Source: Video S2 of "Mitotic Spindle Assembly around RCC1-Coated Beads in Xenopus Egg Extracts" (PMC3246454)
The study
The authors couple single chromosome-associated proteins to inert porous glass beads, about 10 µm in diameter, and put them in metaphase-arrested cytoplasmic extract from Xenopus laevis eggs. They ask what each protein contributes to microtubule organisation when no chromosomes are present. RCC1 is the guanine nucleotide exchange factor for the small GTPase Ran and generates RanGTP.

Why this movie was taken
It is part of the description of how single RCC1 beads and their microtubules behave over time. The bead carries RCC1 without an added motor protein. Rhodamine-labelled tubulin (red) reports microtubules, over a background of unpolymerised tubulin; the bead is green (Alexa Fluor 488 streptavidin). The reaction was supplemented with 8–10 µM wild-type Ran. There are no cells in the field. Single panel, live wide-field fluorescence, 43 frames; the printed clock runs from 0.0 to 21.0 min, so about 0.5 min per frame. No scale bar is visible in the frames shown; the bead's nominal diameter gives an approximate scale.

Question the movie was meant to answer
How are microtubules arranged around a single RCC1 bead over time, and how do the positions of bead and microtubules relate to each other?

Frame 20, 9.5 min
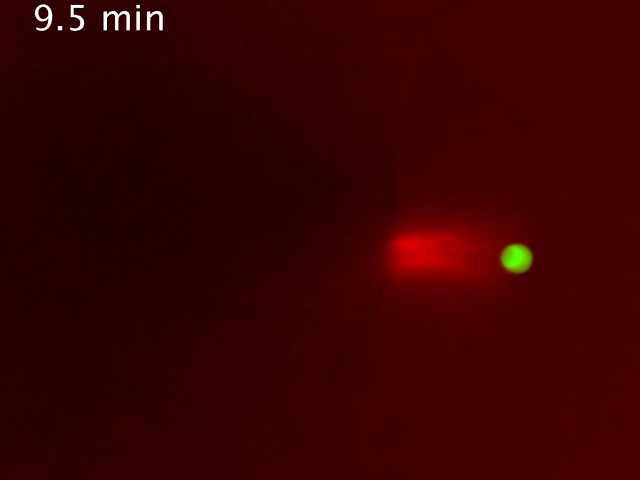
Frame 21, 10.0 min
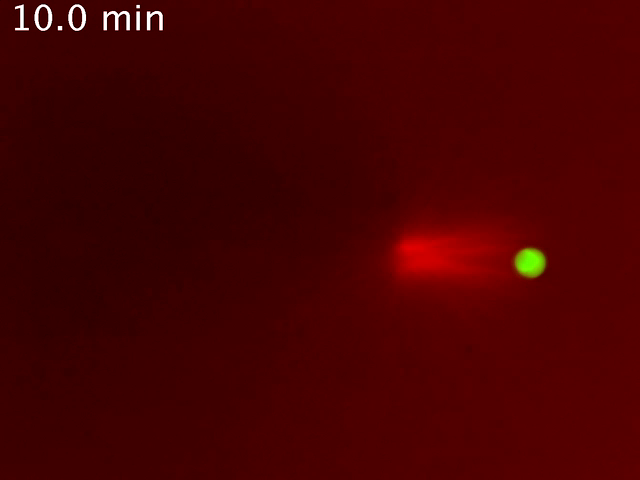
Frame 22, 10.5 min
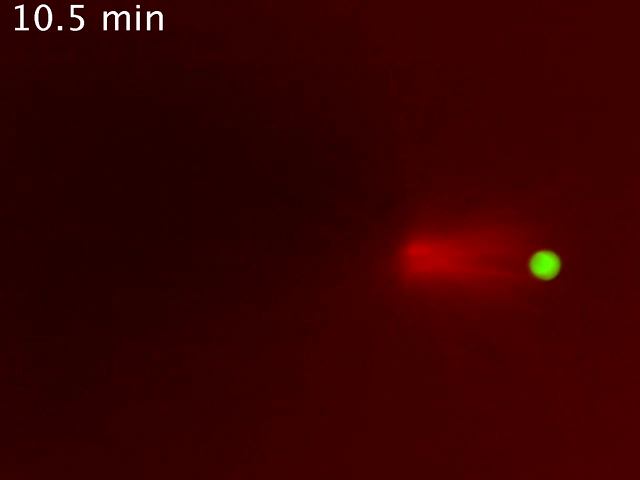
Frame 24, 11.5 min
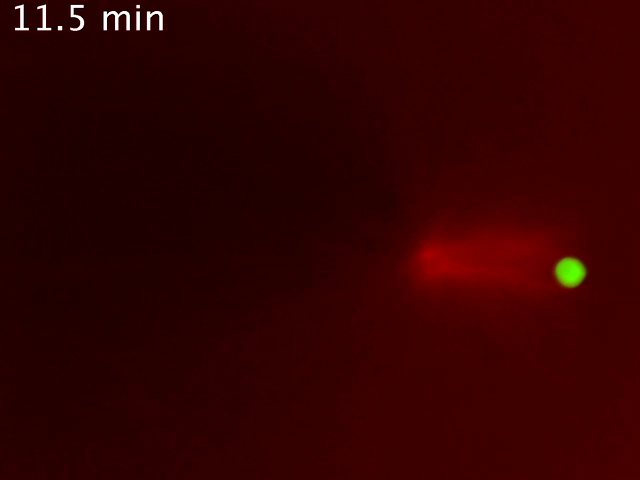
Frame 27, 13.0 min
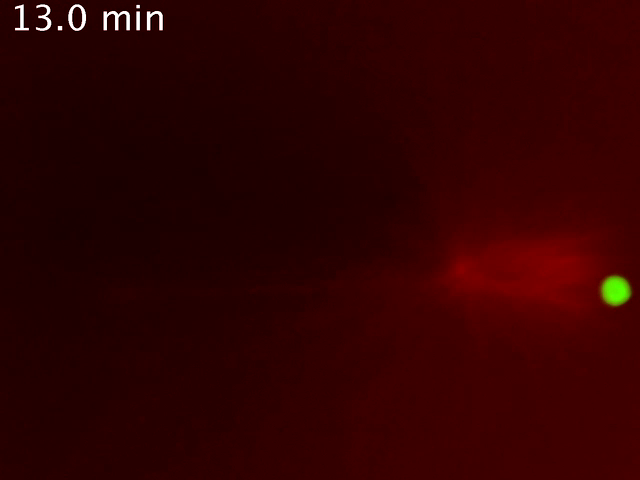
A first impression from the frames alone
The bead's path curves away from the side carrying more microtubules. Seen: the bead's path first rises slightly, is nearly straight along the array axis during the breakout, then bends steadily to one side from about 9 min. By 13-14 min its sideways step is roughly half its forward step. The pole shifts the same way but by less. Over the same period the bead sits at the edge of the splayed array, with most of the nearby polymer on the other side, so it turns away from the denser bundle. Inference: if recruited motors pulled it along the densest bundle, turning toward that bundle would be expected. Pushing by microtubules growing from that side, or transport along the single bundle nearest the bead, fits better. The causal order could also be reversed: sideways flow could move the bead and leave the polymer behind. The notes report the uneven bundles and shared drift but not this curvature.

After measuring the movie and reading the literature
Bead's curved path is mostly whole-array movement
In the one movie that shows it, a protein-coated bead leaving a one-sided microtubule array follows a curved path with more polymer on the outer side, but about two thirds of its sideways movement is shared by the array's pole, and whether uneven pushing steers it cannot be told.

Two tests this claim needs cannot be run: there are no inert markers for local flow, and only one freely moving one-sided RCC1 array was filmed (0 more in 4 other movies). The frame-by-frame test that can be run did not support steering.

The observation itself is sound in that one array. The bead drifts slightly upward, breaks out almost horizontally, then bends downward: over frames 16-27 its heading turns by 21 degrees (CI 17-25). Its sideways step is about 0.4 of its forward step by 13 min and 0.57 at 13.5 min; later values suffer from the bead leaving the picture. Meanwhile polymer behind it shifts from balanced to an upper excess of about 0.27, as two similar strands become a broad upper splay and a lower strand near the bead.

Much of the curve belongs to the whole structure. The array's pole makes 69% of the same sideways displacement, and the line from pole to bead stays at 2-3 degrees until 11.5 min, reaching 6 degrees at 13.5 min. A residual of roughly 15 px, about 4 micrometres, is not shared, and the bead's velocity relative to the pole does turn, by about 50 degrees, as forward separation slows. That counts against pure shared drift.

Does imbalance cause the residual? Turn and imbalance start within overlapping intervals. Their raw correlation is strong because both rise; without the trend it vanishes (rho 0.09 in the image frame, -0.26 relative to the pole), and imbalance against the next relative step runs the wrong way for pushing, though not significantly (-0.52, p 0.07). Before breakout the bead rises with more polymer below it, as pushing predicts, but pole and array rise slightly more. A bead at one edge of a fan must also have more polymer on its other side, and spindle beads show that coupling strongly.

The cause of the shared movement is equally open. Extract commonly carries arrays and cytoplasm together, but flow could not be measured. A dark spot that stays put in frames 24-43 argues against flow or stage drift if it lies in the sample; it may be camera dust.

The paper reports unidirectional movement with trailing microtubules and proposes pushing. Fig 3C already shows the bead off to one side at 13.5 min without comment. Curved paths tied to tail redistribution are known for actin-pushed beads. What is new is one measured path, mostly shared movement, with a small residual of unknown cause.

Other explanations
1. Uneven microtubule pushing steers the bead away from the denser side (about 20%). For: right sign over frames 16-28 in 1 of 1 array, late growth of both; in frames 4-13 the sign also fits in the image frame (more polymer below, imbalance -0.07 to -0.19; bead rises 5.1 px). Against: in that phase the pole rises 6.7 px and the array 6.5, so relative to them the bead moves toward the denser side; no lead in onset; imbalance against next relative step, detrended, rho -0.52 (p 0.07), the opposite of the prediction; no correlation after detrending. 
2. Transport or guidance along the bead-side strand (about 10%). For: a lower strand runs toward the bead in frames 24-28. Against: bright polymer stops behind the bead; no motor was added, though extract motors are not excluded. 
3. Flow or force moves the bead first and leaves polymer behind (about 15%). For: detrended bead step against next imbalance rho 0.52 (p 0.07). Against: not significant, 0.25 relative to pole; no tracers; possible fixed spot. 
4. Artefact (about 5%). Clipping affects only frames 28-30; the turn is clear on frames 16-27. Stage drift could explain only the shared part. 
The reader's inference that motors would turn the bead toward the densest bundle is not a valid discriminator: a motor follows local filament direction, not total density (inference).

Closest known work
Nearest: PMC3486854, Mesoscopic Model of Actin-Based Propulsion (opened). Same: curved paths of polymer-pushed spherical beads, attributed to fluctuating filament number and redistribution of the tail around the bead. Differs: actin, smaller beads, many trajectories. 
PMC3246454 (opened): same movie, pushing proposed; no curvature. 
PMC7759381 (opened): microtubule asters and cytoplasm co-move in frog extract at up to 7 um/min, even in circles on dynein-coated coverslips. Same: shared array movement is ordinary in extract. Differs: interphase asters. 
PMC2738636, actin bead symmetry breaking (search abstract only). 
Left as new: one measured curved path of a bead trailed by microtubules, with a residual of about 15 px relative to the pole. No search hit described this.

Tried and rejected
Flow subtraction by block matching: failed off the array, worked on the pole. First pole estimate from the array's left edge gave a nearly straight relative path (turn 4.9 deg); template tracking overturned this (48-54 deg turn in relative velocity), so 'straight relative to the pole' is withdrawn and axis angle plus shared displacement are used. Raw centroids from frame 28: edge-clipped. Onset timing: overlapping intervals; detrended lead-lag: nothing significant in either direction. Spindle proxy: inconsistent sign. Dark spot as passive marker: no net movement but its identity is unknown.

